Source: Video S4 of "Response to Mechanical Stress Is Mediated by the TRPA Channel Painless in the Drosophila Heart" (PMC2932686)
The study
The authors ask whether the heart of third-instar Drosophila larvae senses and responds to mechanical forces, such as those produced by the larva's own body-muscle contractions, and which genes are involved. They knock down candidate genes by RNAi in the heart only and watch the heartbeat.

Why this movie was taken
It shows a larva in which painless, a gene encoding a TRPA-family cation channel, is knocked down in the cardiac tube. The NP1029-Gal4 driver also expresses membrane-bound GFP there (shown in grey), so the heart can be seen through the transparent cuticle. In this test larvae are awake and stuck to double-faced tape by the ventral side: they still contract as they attempt to crawl but cannot advance, so the whole heart may shift or deform in the field. Single panel, posterior to the right. Which of the RNAi lines was used, the frame interval and the scale are not stated; no clock or scale bar is evident in the frames supplied.

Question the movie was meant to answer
How does the heart beat before, during and after a general contraction of the larva when painless is knocked down in the heart?

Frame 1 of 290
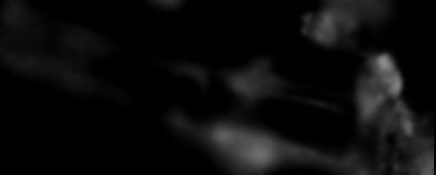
The larval heart is a muscular tube under the dorsal cuticle: a narrow aorta toward the head and a wider, contractile heart chamber in the posterior abdomen. From other work, paired cardiomyocytes enclose the lumen, ostia admit hemolymph, a valve separates heart from aorta, and alary muscles tether the tube to the body wall. The beat is myogenic, so the myocytes generate their own rhythm, which other inputs can adjust. Because the tube is anchored inside a moving body, each crawling contraction squeezes and stretches it. The experiment asks whether the myocytes sense that load, and whether they need Painless, a TRPA channel that could pass cation current, to respond.

Here membrane GFP outlines two faint, roughly parallel walls running from the anterior end toward the posterior, separated by an unlabelled space that is probably the lumen. Thicker, brighter swellings along the walls may be cell bodies, ostial cells or pericardial cells; the blur prevents a firm choice. The brightest, folded-looking tissue lies posteriorly, perhaps a wall nearer the focal plane or bunched by body posture. The lumen appears open along part of its length, but one still cannot give the beat phase, the rate, or whether the body wall is contracting.

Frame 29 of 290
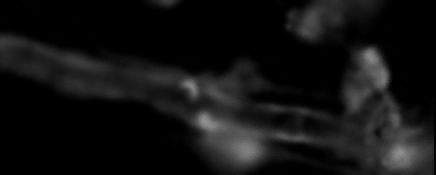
The painless-knockdown heart beats fast and regularly, giving a baseline before the body loads it. Its posterior chamber is wide at frame 1, narrows to roughly half that by frames 3-4, and repeats the cycle with systoles near frames 3, 8, 13, 18-19, 24 and 29, about 5.1 frames apart. Neighbouring tissue hardly moves within a beat, so this is cardiomyocyte systole; the tube also brightens each time, probably as membrane bunches and moves into focus. Frame 1 therefore showed a relaxed, filled heart.

On average the posterior chamber reaches systole about a third of a frame before the tube nearer the head: at frame 25 the chamber has reopened while the anterior tube is still narrow. This fits a headward contraction wave, the main pattern reported in other larvae (PMC3003684).

Two bright, curved bodies on opposite walls approach each other at each systole; their pairing suggests ostial or valve cells. From about frame 22 the heart and surrounding tissue drift headward together, probably the start of a crawling contraction. The folded posterior tissue moves without narrowing and is probably not heart wall, as suggested earlier.

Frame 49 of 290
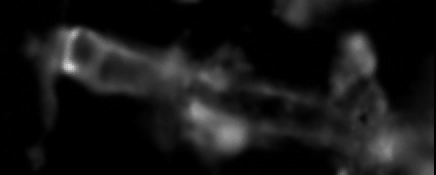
The painless-knockdown heart keeps its unloaded rhythm as the body begins to compress it lengthwise. Systoles at frames 34, 39 and 44 are still about 5.1 frames apart, and another is under way at frames 49-50, about five and a half frames later. Wall separation in the posterior chamber falls by roughly half each time while neighbouring tissue stays almost still. The paired bright bodies approach each other at systole, supporting their identity as ostial or valve cells.

From about frame 36, and clearly by frames 42-49, the anterior heart is drawn posteriorly and shortens, while posterior landmarks move only slightly headward. This is probably body-wall muscle contraction transmitted through the heart's attachments. By frame 49 the anterior tube is buckled, with a bright transverse band that is more likely folded membrane seen edge-on than new GFP. The strand leaving it sideways may be an alary muscle.

There is no arrest as shortening starts, and at most a slight lengthening of the last interval. Whether Painless matters cannot be told from this heart alone.

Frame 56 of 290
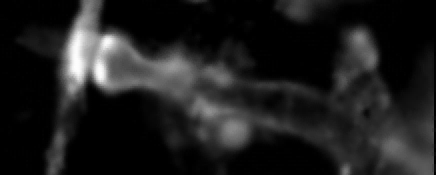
The painless-knockdown heart keeps contracting as the body squeezes it further. Its posterior walls are closest at frames 49-50, wide at 51-53 and close again at 55, so one more beat arrives about five and a half frames after the last, against five before shortening began.

The shortened anterior region changes shape with the same rhythm, but its narrowing does not match systole. It is an open, dark-centred tube crossed by a transverse rim at frames 49-50 and again at 54-55, as the chamber contracts, and a wide head on a narrower neck at 51-53, while the chamber is full. By frame 56 the chamber is reopening and the neck has narrowed again. The neck is therefore probably a kink or fold that shifts as the chamber fills and empties, not a second contraction following the first, and it gives no wave direction here.

Meanwhile the anterior end is still being pulled posteriorly, bunching membrane into a rounded, bright end. The strand beside it now extends to both sides and is distinct from that end, supporting an alary-muscle attachment; its brightening probably reflects focus or bunching. No arrest appears.

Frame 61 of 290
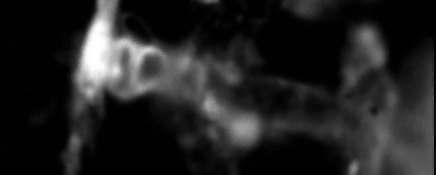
The painless-knockdown heart refills after its last systole, even though body compression is still increasing. By frames 57-58 its posterior walls have moved apart, a change better explained by diastole than by passive squeezing, and they stay wide through frame 59. They begin to close again at frames 60-61, so the next systole is coming about six frames or more after the last, later than the five-frame unloaded rhythm would bring it.

The transverse strand moves posteriorly faster than the tissue behind it, closing its gap with the rounded anterior end at frame 60. At frame 61, as the chamber starts to contract, that single rounded profile abruptly becomes two adjoining ring-like compartments, separated by a bright transverse partition. Most likely the shortened tube has buckled and its wall folds across the lumen as it contracts, with GFP-labelled membrane seen edge-on. Valve closure could contribute. The rounded "end" is therefore probably a bend leaving the focal plane.

The heart is still beating under load, and diastole is getting longer.

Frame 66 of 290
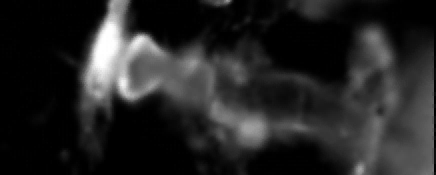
The painless-knockdown heart completes another beat while its anterior end stays compressed. At frame 62 the posterior walls draw together by roughly a quarter to a third from just before, about 45% from full diastole, and sharpen, while neighbouring tissue and the dark spot farther back hold still. By frame 63 the chamber has reopened, so this was cardiomyocyte systole followed by diastole. The lower wall sharpens again at frame 66, but without clear narrowing, so a new beat cannot be called.

The transverse partition is gone by frame 62, when the anterior end becomes a single compact, bright bulb. It then spreads into a wide, thick-rimmed pouch behind a narrower neck. The partition was therefore a transient fold or contraction rather than a stable wall, and the pouch probably opens as the myocytes relax and hemolymph refills it.

From frame 64 the strand, pouch and posterior landmarks drift posteriorly together, suggesting that lengthwise shortening has slowed. Rhythm persists under load, but this systole came more than six frames after the last, against five before the body shortened.

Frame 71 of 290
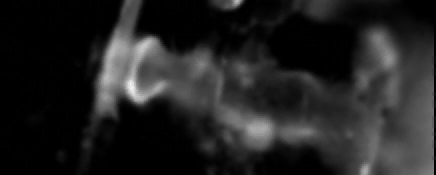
The painless-knockdown heart completes another beat while still shortened by the body. At frame 67 the anterior pouch again becomes two adjoining rings separated by a transverse partition. At frame 68 it shrinks to a compact bright bulb while the posterior walls draw together by roughly a quarter, and by frame 69 both regions have reopened. This repeats the sequence of frames 61-63, and a similar rim crossed the tube at frames 49 and 54-55, also as the chamber was closing. The partition therefore recurs with the beat, probably as a valve or wall fold closing across the lumen in early systole, rather than buckling alone.

These two beats are six frames apart. Against the five-frame rhythm before the body contracted, the heart is beating more slowly under load, though far from arrest. The added time is spent in diastole; systole remains brief. In frames 69-71 the relaxed heart drifts posteriorly with its surroundings, while the anterior strand dims, probably through defocus or less bunching. The body has not clearly released it.

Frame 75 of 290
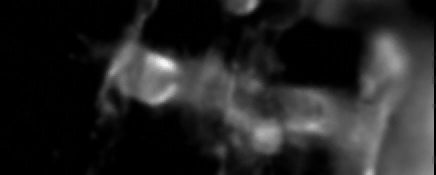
The painless-knockdown heart begins another beat as its folded anterior end starts to open out. In frames 71-73 the posterior chamber stays wide while the bright arc across the anterior pouch fades, exposing tube wall that continues forward to the strand. This probably means a fold is flattening or turning out of focus as lengthwise compression eases, although the tube is still short and a tilt could look the same. At frame 74 the posterior walls begin to close, and by frame 75 they are roughly 30% nearer. The pouch shrinks into a bulb over the same two frames, with paired bright bodies at its rear edge, so cardiomyocyte systole reaches both regions together at this sampling.

No two-ring stage precedes this systole, so the partition I tied to each beat probably also depends on how folded the tube is. Systole comes about seven frames after the last, against six just before and five before shortening began, so the slowing under load is still deepening. Posterior landmarks drift backward with the heart, which shows no arrest.

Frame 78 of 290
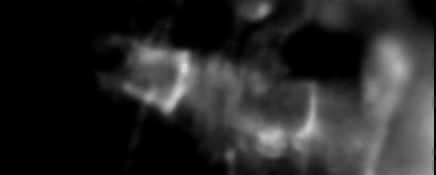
The painless-knockdown heart relaxes and refills while its anterior end keeps unfolding. The heart is still narrow at frame 76, but by frame 77 its posterior walls have moved about 40% farther apart and the anterior bulb has widened into a pouch, while neighbouring tissue shifts only slightly, as expected for diastole. Frame 78 adds almost no change.

The paired bright bodies behind the pouch are separated by a gap in systole and joined into a transverse band in diastole. A second thin arc, just emerging at frame 76, spans the posterior chamber by frame 77. Valve leaflets or ostial lips that close during filling could produce this, limiting backflow, although stretched wall folds are possible and flow is not visible. This weakens my earlier claim that transverse partitions represent closure in early systole.

The anterior strand fades as two tube walls appear ahead of the pouch, probably reflecting easing compression or tilt. The beat completes without arrest.

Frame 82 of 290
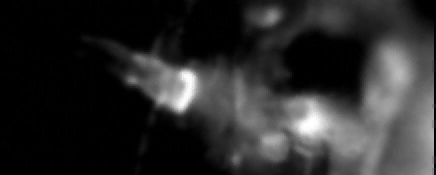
The painless-knockdown heart finishes filling, holds in diastole, then contracts quickly. It barely changes through frames 78-80 apart from a slight posterior drift. By frame 81 the chamber and anterior pouch are both narrowing, and at frame 82 the band behind the pouch is about a third shorter. Neighbouring tissue hardly moves, so this is cardiomyocyte systole. Most of the inward movement is on one side of the tube, perhaps because the other is held more firmly or the tube is tilted.

The band stays continuous and brightens as it shortens, while the posterior arc collapses into a compact bright mass, probably because labelled membrane bunches. This undercuts my suggestion that the band joins only during filling: it may be a valve or ostial fold, but its opening cannot be read from this.

The thin walls ahead of the pouch now converge farther headward, suggesting the tube is still unfolding. Peak narrowing comes six to seven frames after the last, so the beat stays slower than the five frames seen before shortening, with the pause falling in diastole.

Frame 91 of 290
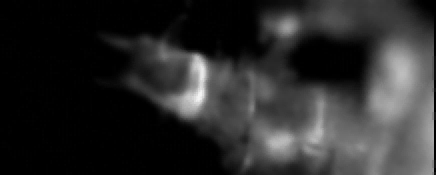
The painless-knockdown heart completes another full beat while the body holds almost still, then a new body movement begins. The myocytes relax quickly: by frame 83 the posterior arc has re-formed from its compact mass and the anterior pouch is reopening. Both regions are wide by frame 85 and stay so through frame 87. Systole starts at frame 88 and peaks at 89, when the band behind the pouch is about a third shorter and the arc collapses again. This repetition supports membrane bunching during contraction rather than lasting damage or a rise in GFP. Peaks are seven frames apart, so the loaded rhythm is fairly even but about 30% slower than before the body shortened.

By frame 91 the chamber has refilled, but the tissue beside it and the middle of the heart have shifted posteriorly more than the posterior arc has. Body-wall muscles are probably shortening this region again, and bright membrane gathers at one corner of the pouch. Tilt could contribute, but my earlier view of simply easing compression no longer holds.

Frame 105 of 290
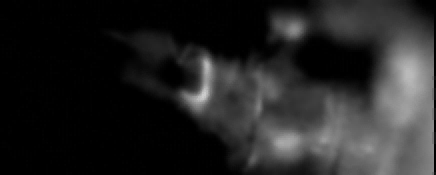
The painless-knockdown heart completes two more beats while body movement carries it a little farther posteriorly. It is relaxed at frames 91-93, contracted at 96, refilled at 98-100, contracted again at 103 and open at 105. With earlier peaks at 82 and 89, this fits the same seven-frame rhythm, although sampling could hide a one-frame change. The tube ahead of the pouch narrows with each beat, so cardiomyocytes there contract too.

At systole the bright band curls into a C, then at frame 103 into a complete ring around an open center, before reopening into a J-shaped rim. A ring suggests that we look partly down a bent tube as its circumference tightens, so I now favor wall around a bend over the valve or ostial fold I proposed for this band. The dimmer anterior walls probably dip out of focus.

The middle of the heart and neighboring tissue move posteriorly until about frames 98-100, then drift back slightly, perhaps the start of body-wall relaxation.

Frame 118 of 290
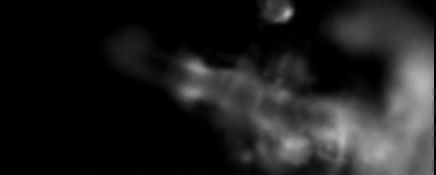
The painless-knockdown heart completes two more beats while the body lets it lengthen again. It is relaxed at frames 105-109, contracted at 111, refilled at 114-116 and contracted at 118, when its paired bright bodies sit about half as far apart. The interval stretches from seven frames to about seven and a half and then eight, so the heart slows further even as compression eases. The extra time is spent in a still, open diastole, as at frames 112-117.

Between these two systoles, the distance from the paired bodies to the posterior arc grows by roughly a tenth. Because both frames show the heart contracted, beat phase does not explain this; body-wall muscles are probably relaxing, although tilt may contribute. Meanwhile the bright band linking the paired bodies thins, and by frame 114 it leaves two separate wall spots that do not rejoin at the next systole. This supports a bend unfolding, with the spots probably the ostial or valve cells seen before compression. Whether losing Painless alters the response still cannot be judged from this heart alone.

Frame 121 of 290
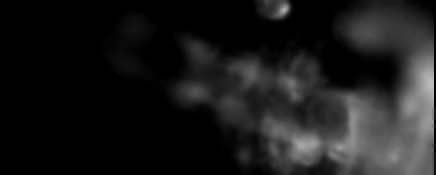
The painless-knockdown heart finishes systole and relaxes sharply. The cardiomyocytes hold the tube narrow through frame 119, when the posterior chamber is slightly tighter than at frame 118, so the peak falls about eight frames after the last, over half again as long as the five-frame interval before load. By frame 120 the paired bodies have sprung about two-thirds farther apart, and frame 121 adds little, so relaxation itself stays as quick as one frame step even though the rhythm has slowed. One wall does nearly all the moving, again suggesting a tilted or unevenly tethered tube.

The posterior bright mass spreads back into a long arc behind a dark, open lumen, bowed away from the head, as expected of a flexible wall or fold when the chamber refills. Farther forward, the dim compact end opens into a hollow arc, so relaxation reaches there too.

Posterior tissue drifts backward while the paired bodies stay near their place, consistent with continued lengthening as body-wall muscles relax, though filling also contributes.

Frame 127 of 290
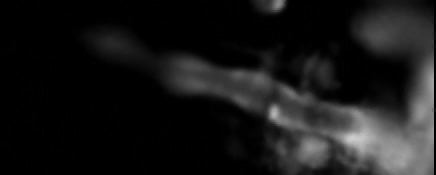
The painless-knockdown heart stays filled, then contracts along its whole visible length. From frames 121 to 125 the chamber remains wide while the posterior arc and adjoining tissue drift slowly backward. The anterior wall swellings hardly move, so the tube is still lengthening, probably as body-wall muscles relax. At frame 126 the walls close sharply, and by frame 127 the posterior chamber and the tube ahead of it are roughly 40-50% narrower while neighboring tissue nearly holds still: cardiomyocyte systole. The faint headward arc collapses at the same time into a bulb, then a slender spindle, so no wave direction can be read.

The contracted tube now runs almost straight, without the ring or pouch, supporting the view that those were load-induced bends.

Systole peaks near frame 127, a little over eight frames after the last and the longest interval so far. After seven, seven and a half and eight, the heart has slowed step by step while the body was already letting it lengthen, so its rate does not simply follow how shortened it looks. Even this pause is not an arrest.

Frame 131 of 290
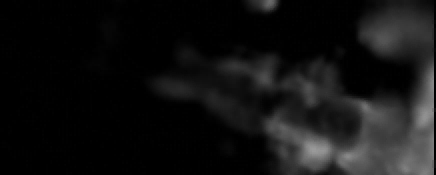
The painless-knockdown heart releases its contraction and refills along the whole visible tube. The cardiomyocytes are already relaxing at frame 128, and by frame 129 the walls are far apart around a dark lumen, with the posterior arc stretched across the rear of the chamber. The slender anterior spindle parts into two very faint walls over the same frames, so relaxation reaches there too. The loss of brightness probably reflects membrane spreading and leaving focus, not loss of GFP.

Both walls now move outward, unlike the one-sided relaxation at frame 120, so that asymmetry was probably due more to tilt or bending under load than to fixed tethering.

From frames 129 to 131 the heart holds in diastole while its front edges slightly headward and the posterior tissue slips backward, consistent with continued lengthening as body-wall muscles relax. Reopening at frame 128 places the last systolic peak at 127, eight frames after the one before. Recent intervals are near eight frames, against five before load, so the heart is beating at roughly 60% of its unloaded rate.

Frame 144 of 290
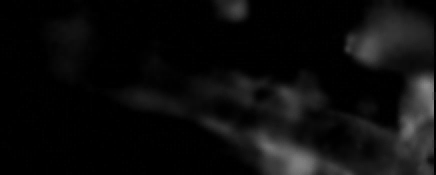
The painless-knockdown heart completes two more beats as the body eases it toward a straighter, longer form, and its rhythm starts to quicken. Cardiomyocytes hold the tube narrow at frames 133-135 and 140-142, with wide diastoles at 131, 137 and 144. Systoles peak at 134 and 141, about seven frames apart, down from just over eight at the slowest but still longer than the five frames before load.

At both systoles, walls ahead of the main chamber also draw together and reappear as a faint headward continuation of the heart, then fade in diastole, probably as they leave focus.

By frame 140 the kinked wall beside the posterior arc has smoothed and continues behind it. The arc thins into a faint transverse line with dark lumen on both sides, so it was not the rear limit of the chamber, as I implied. It was probably a fold relaxing, or overlying tissue sliding back, although a valve remains possible. From about frame 140 the heart and surrounding tissue move headward together, reversing the posterior drift, as expected if body-wall muscles are releasing.

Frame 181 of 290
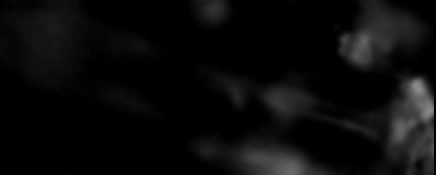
The painless-knockdown heart regains its unloaded rhythm as the body releases it. Systoles fall near frames 147, 153, 159, 164, 169, 174 and 178-179: the interval shortens from about six and a half frames to between five and six, then settles at five by frame 164. No beat is dropped. Recovery comes mostly from shorter diastoles; the chamber closes and reopens as briskly as before.

The heart also finishes straightening. Comparing systoles, the distance between the paired wall bodies and the folded posterior tissue grows by only a few percent between frames 148 and 164, then hardly changes, so most lengthening is over. From about frame 164 the whole region creeps headward together. The walls near the head are drawn together at each systole and part again in diastole, showing that cardiomyocytes along this stretch contract. With the tube straight, the posterior chamber again leads the anterior walls by a fraction of a frame: a headward wave, as before load.

By the last frames the transverse veil is mostly gone and a thin wall borders a dark posterior lumen. That favors a load-related fold or overlying tissue over a valve there.

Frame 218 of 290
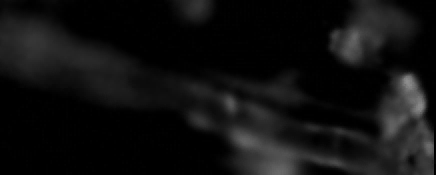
The painless-knockdown heart beats steadily at its unloaded rate while the body carries it slowly headward. Systoles follow at about frames 183, 188, 193, 198, 203, 208, 213 and 218, 4.9 frames apart with almost no variation. That is slightly shorter than the 5.1 frames before load, so recovery is complete and no slowing lingers after release. At each systole the paired wall bodies sit roughly 40% closer and the anterior walls merge into one band; at each diastole both regions reopen fully.

The posterior chamber reaches systole nearly half a frame before the tube nearer the head, in agreement with a headward wave.

In systole the heart wall pulls away from a pointed swelling and thin strand beside it, which barely move; in diastole they overlap as one bright body. This is probably an alary-muscle attachment or pericardial tissue outside the myocardium. From about frame 199 the whole region drifts headward, anterior landmarks slightly more than posterior ones, probably as body-wall muscles keep relaxing.

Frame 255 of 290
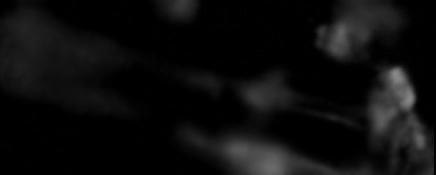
The painless-knockdown heart keeps its fast, even rhythm, and it has probably stopped lengthening. Systoles come at about frames 223, 228, 233, 237-238, 243, 247-248 and 252-253, five frames apart, each followed by full refilling. From 218 to 243, both in systole, the paired wall bodies and posterior tissue drift headward by about the same amount. This looks like the whole region being carried along by body movement, with little further stretch.

The beat still travels toward the head. At frame 237 the chamber is narrow while the walls nearer the head remain partly apart; by 238 they are merged, and at 239 the chamber has reopened while the anterior tube is still dense. On average the chamber leads by about a quarter of a frame. The same myocytes therefore contract in sequence, which should push hemolymph toward the aorta, although flow is not visible. The pointed swelling again stays put as the wall pulls inward, supporting an attachment or pericardial tissue. No arrest or missed beat is visible.

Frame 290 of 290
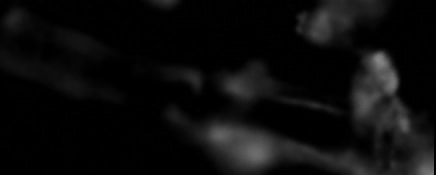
The painless-knockdown heart is still contracting and refilling fully, at its unloaded rate, as the movie ends. Systoles fall near frames 257-258, 262-263, 267-268, 272-273, 277-278, 282-283 and 287-288, five frames apart, with wide diastoles between and at frame 290. At systole the posterior chamber becomes two sharp, close walls with faint cross-strands, possibly folds or circular fibers. The chamber leads: the anterior walls are still partly parted at 267 and stay close at 284, after the chamber has opened, again a headward wave. Heart and surrounding tissue drift headward together, carried by the body without clear stretching.

Overall, this heart beats every five frames before the contraction, slows to about eight while shortened and early in release, and returns to five, never missing more than a fraction of a beat. In the study's wild-type movie the heart instead stands still, walls apart, for about nine beat periods during a similar contraction. The contrast fits a need for cardiac Painless in the arrest; the slowing that remains could reflect incomplete knockdown, other sensors or mechanics.

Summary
The larval heart is a myogenic tube tethered within a moving body, so it drives its own beat while body-wall muscles deform it. Membrane GFP shows this painless-knockdown heart long and beating regularly from the start, with a systole about every 5.1 frames (frames 3 to 44). The posterior chamber contracts a fraction of a frame before the tube nearer the head, a headward wave. From about frame 36 the body shortens the heart, drawing its anterior end posteriorly until, by frames 49-66, it is folded into a thick-rimmed pouch. The cardiomyocytes keep closing and reopening the lumen, but intervals stretch to six or seven frames (systoles near 55, 62, 68, 75, 82, 89, 96 and 103), mostly through longer diastoles. A further body movement shifts the heart at frames 90-100. From about frame 105 the tube lengthens, and its ring and pouch disappear, which marks them as load-induced bends. The beat is slowest then, about eight frames at 111-127, and quickens to five by frame 164, where it stays to the end. By frame 290 the relaxed heart has nearly the same form and position as at frame 1.

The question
When painless is knocked down in the heart, the beat continues through a general contraction. Before it, intervals are 5.1 frames; during it they lengthen to 6-7, then to just over eight as release begins, about 60% of the starting rate; afterwards they return to 5.0. The longest gap between systoles is about 8.3 frames, so there is no arrest. The study's wild-type movie shows what is lost: a heart beating every seven frames stands still, walls apart, for about 66 frames during a general contraction. A pain4 mutant heart, like this one, never stops (4.8 frames, lengthening to about 5.4 under load), and re-expressing painless in the mutant's heart restores a pause of about 35 frames. Together they support a need for cardiac Painless in the arrest. This is one larva per condition, with no stated frame interval and contractions of unmeasured strength, so the movies alone cannot show that Painless is itself the force sensor.

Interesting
1. The heart does not arrest, yet its interval grows by about 60% and recovers. The pain4 heart lengthens its interval by only about a tenth, so the larger slowing could be a residual response through incomplete knockdown, but other channels, slower refilling or a stronger contraction could do the same. I am confident of the slowing, not its cause. Test: grade imposed compression and compare intervals across several RNAi lines, pain mutants and controls.

2. The longest intervals (frames 111-127) come after the tube has begun to lengthen, not when it is most folded. The pacemaker may respond to stretch or with a delay, or may recover slowly. Confidence is moderate for the timing and low for the mechanism. Test: impose shortening and stretch separately while recording calcium in cardiomyocytes.

3. The heart folds severely, yet frame 290 nearly matches frame 1, and the headward lag returns to about a third of a frame. Its wall, matrix and alary attachments may recoil elastically, although the body's return could alone restore its shape. I am confident of the recovery, not its cause. Test: weaken Pericardin or sever alary muscles, then track wall landmarks and wave timing through repeated contractions.

